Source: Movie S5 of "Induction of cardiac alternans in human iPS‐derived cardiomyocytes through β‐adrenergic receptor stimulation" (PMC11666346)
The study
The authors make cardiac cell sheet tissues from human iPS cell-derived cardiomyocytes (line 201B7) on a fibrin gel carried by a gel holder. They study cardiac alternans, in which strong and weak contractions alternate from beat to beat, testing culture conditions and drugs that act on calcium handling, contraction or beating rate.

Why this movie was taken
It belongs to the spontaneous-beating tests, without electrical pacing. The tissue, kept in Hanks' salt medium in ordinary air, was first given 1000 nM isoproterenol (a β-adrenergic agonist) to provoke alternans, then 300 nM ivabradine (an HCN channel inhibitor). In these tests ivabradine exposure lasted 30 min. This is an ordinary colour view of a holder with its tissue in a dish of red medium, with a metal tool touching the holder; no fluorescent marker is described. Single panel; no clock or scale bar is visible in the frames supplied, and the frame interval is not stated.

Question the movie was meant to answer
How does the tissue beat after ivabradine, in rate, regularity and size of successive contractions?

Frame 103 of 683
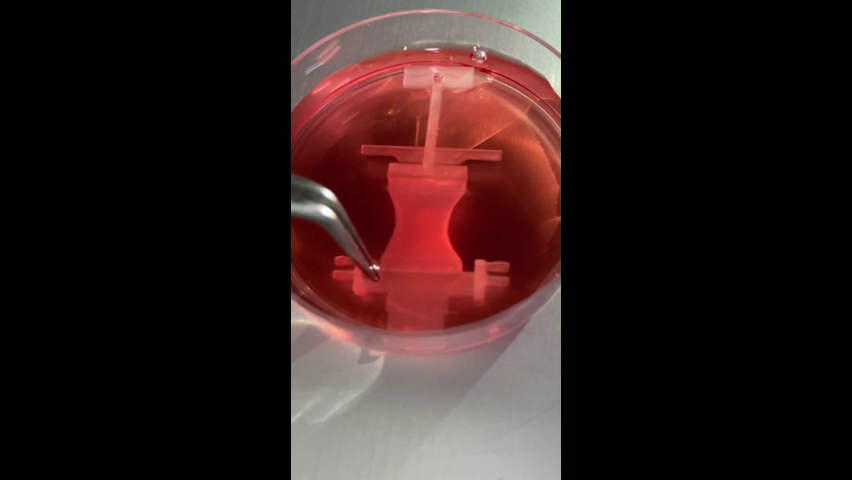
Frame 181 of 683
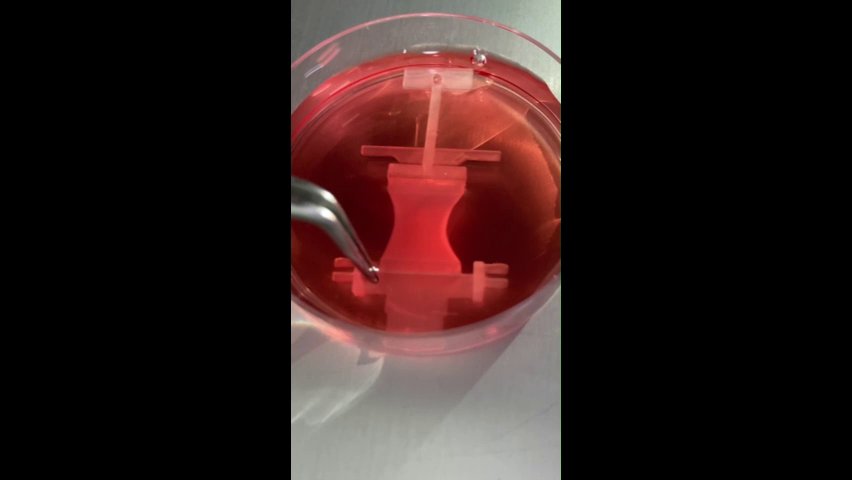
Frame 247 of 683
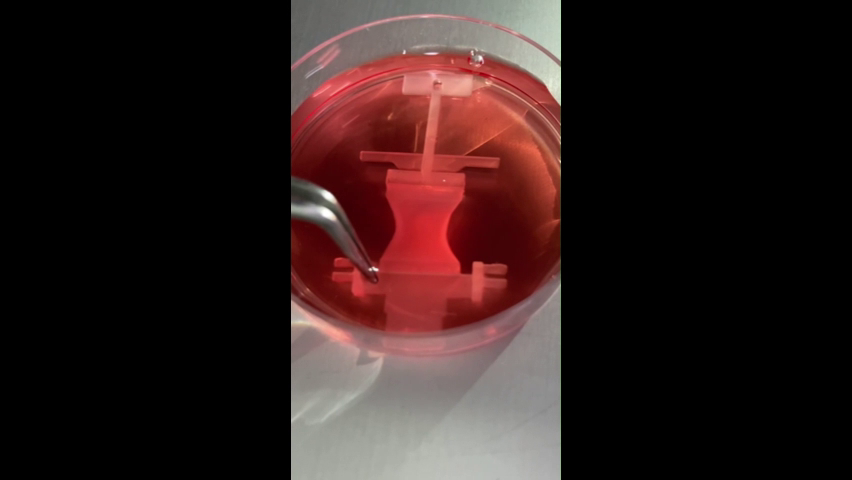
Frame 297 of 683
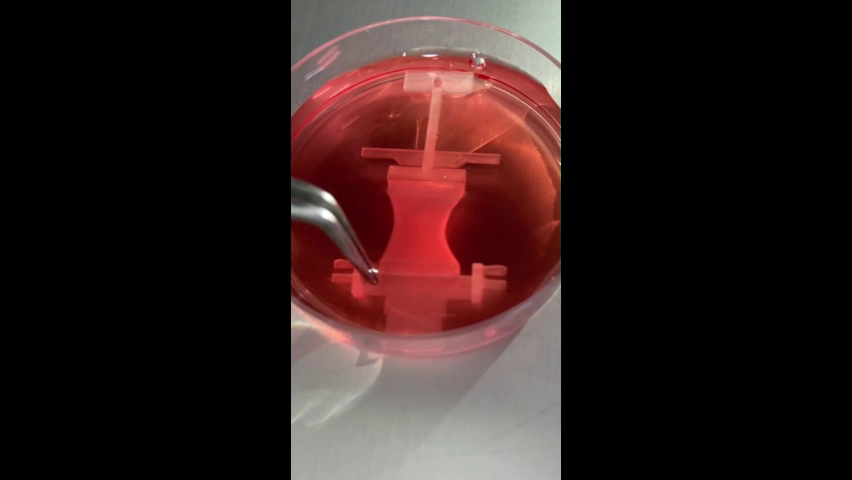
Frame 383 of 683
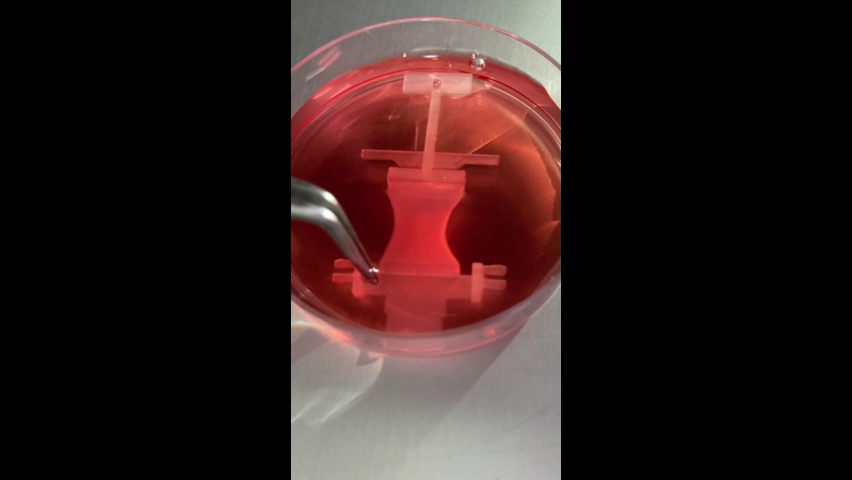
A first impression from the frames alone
Strong and weak beats keep alternating at a slow, even rhythm after ivabradine. Seen: five beats with onsets near frames 100, 241, 381, 522 and 662 peak at about 5, 8, 5, 8 and 5% of sheet length. Long, visibly quiet rests separate them, and no extra twitch is seen. Known: alternans is usually explained by fast rates that leave too little time for calcium release or reuptake to recover. Inference: the sheet spends most of each cycle at rest, so incomplete mechanical relaxation is not the cause. Something with a beat-long memory is more likely, such as store load, release-channel recovery or a signalling state sustained by isoproterenol. The rate in seconds is unknown because the frame interval is not given.

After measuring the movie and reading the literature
Strong-weak heartbeats persist after a slowing drug
In one filmed heart-cell sheet slowed by ivabradine, five of five beats alternate weak and strong with long rests between them; the source paper already reports and discusses this.

The key missing tests come first: nobody recorded calcium, store load or voltage after ivabradine, the movie holds only five beats of one tissue, and no other movie shows the drug. The cause is therefore inferred.

What is seen is solid. Five of five contractions alternate weak and strong: 4.4, 7.6, 4.3, 6.9 and 4.7 px between the bars, and 3.5, 5.9, 3.4, 5.8 and 3.7 px on a second landmark pair with rest noise of 0.02-0.03 px. Weak beats are about 0.6 of strong ones. Intervals are 140-141 frames, and four of four rests contain no extra twitch. The file carries no usable clock. At 30 frames/s, an assumption, this would be about 12.8 beats/min, near the published mean of 12.1.

Calcium alternates in two of two isoproterenol movies, 13 of 13 and 29 of 29 sign flips, and in neither pre-drug movie. All tiles are in phase, 48 of 48 and 80 of 80. These samples had no ivabradine, and tiles are not single cells.

The source paper reports the finding, plots it in Figure 6c, cites this movie and draws nearly the same inference. The first reader's exclusion of incomplete mechanical relaxation holds; a calcium-handling memory is plausible but not shown. Two facts limit it. Ivabradine raises the weak/strong ratio from 0.62 to 0.87, so rate matters. And the movie's ratio is below all five force ratios in Figure 6c (lowest about 0.78, by eye). Displacement is not force, and force was measured in a 36.5 C box (Figure 1) while the movie shows an open dish, so the movie may overstate the remaining alternans.

Two details remain. Weak beats after ivabradine relax more slowly, in two weak against two strong complete beats; the paper shows this in isoproterenol alone (Figure 7). In S4, small calcium transients last about twice as long as large ones, 16 of 16, with a plateau. This could mean a long action potential on weak beats that reloads the store. But in S2 the lengthening is slight and ranges overlap, voltage was never measured, and SERCA activity or RyR leak could also slow decay. Negative calcium-to-voltage coupling is known from models and discordant alternans from rabbit hearts. I give this reading 0.18.

Verdict: a real, clear observation already in the source paper; nothing in the finding itself is new.

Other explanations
1. Time-dependent RyR refractoriness alone, about 10%. For: slowing weakens alternans. Against: it persists near 12 beats/min, slower than undrugged tissue at about 20 with ratio 1.00. Missing test: release recovery measured after ivabradine.
2. Filming conditions (for example cooling or handling), about 10%. For: force was recorded in a box at 36.5 C on a load cell (Fig. 1), while the movie shows an open dish with forceps, temperature not given in the passages read; its ratio is lower than Fig. 6c. Against: Fig. 6c still alternates on the load cell, so this can affect size but not mere existence.
3. Alternating rest interval, about 5%. For: S4 intervals are 18.4/19.7 frames, longer before the large beat in 14 of 14 pairs; S5 about 1% the same way. Against: fixed-height S5 onsets do not show it consistently; S2 loses the order mid-movie and has 7 repeated frames; alternans also occurs at fixed 1.5 Hz pacing.
4. Fading transient, about 5%. For: only 5 beats filmed. Against: no decline over them, and Fig. 6c alternates over five beats. A long recording is missing.
5. Partial recruitment of the sheet on weak beats, about 5%. Against: both bar ends scale together; S2 and S4 tiles all in phase, in other samples. Strain inside the S5 sheet was not resolved.
6. Drift or tracking artefact, below 1%: two landmark pairs agree.

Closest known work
Nearest: PMC11666346, the source, opened: same tissue, drug order, observation and nearly the same argument. Left as new: nothing in the finding itself; only a relaxation measurement in 2 weak and 2 strong ivabradine beats, and the shape of S4 transients.
PMC4263367 (opened): human atrial model, alternans at slower pacing from steep release-load slope; cycles of about 400 ms, simulated.
PMC5786340 (opened): model defining negative calcium-to-voltage coupling; no slow spontaneous tissue.
PMC6933003 (opened): calcium/voltage-discordant alternans in rabbit heart with NS5806; cycles 200-333 ms.
PMC4785612 (opened): isoproterenol plus RyR leak gives two-phase calcium decay; not alternans.
PMC9061684 (opened): pacing-driven alternans in mutant human iPSC cardiomyocytes.
PMC3563653 (abstract only): RyR refractoriness model at rapid pacing.

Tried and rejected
Repeated frames in S5: none among decoded frames; S1 and S2 contain 9 and 7 repeats, so their timings are rough. Extra twitches: none. Opposite sideways swing on strong and weak beats: an effect of taking the largest excursion; the trace goes left then right in both. Sheet width: row 220 shows no useful change, rows 200 and 240 sample a moving outline. Interval alternation as driver in S5: about 1% by one onset rule, not consistent by another. General lengthening of small calcium transients: strong in S4, slight in S2. First script ran out of memory.

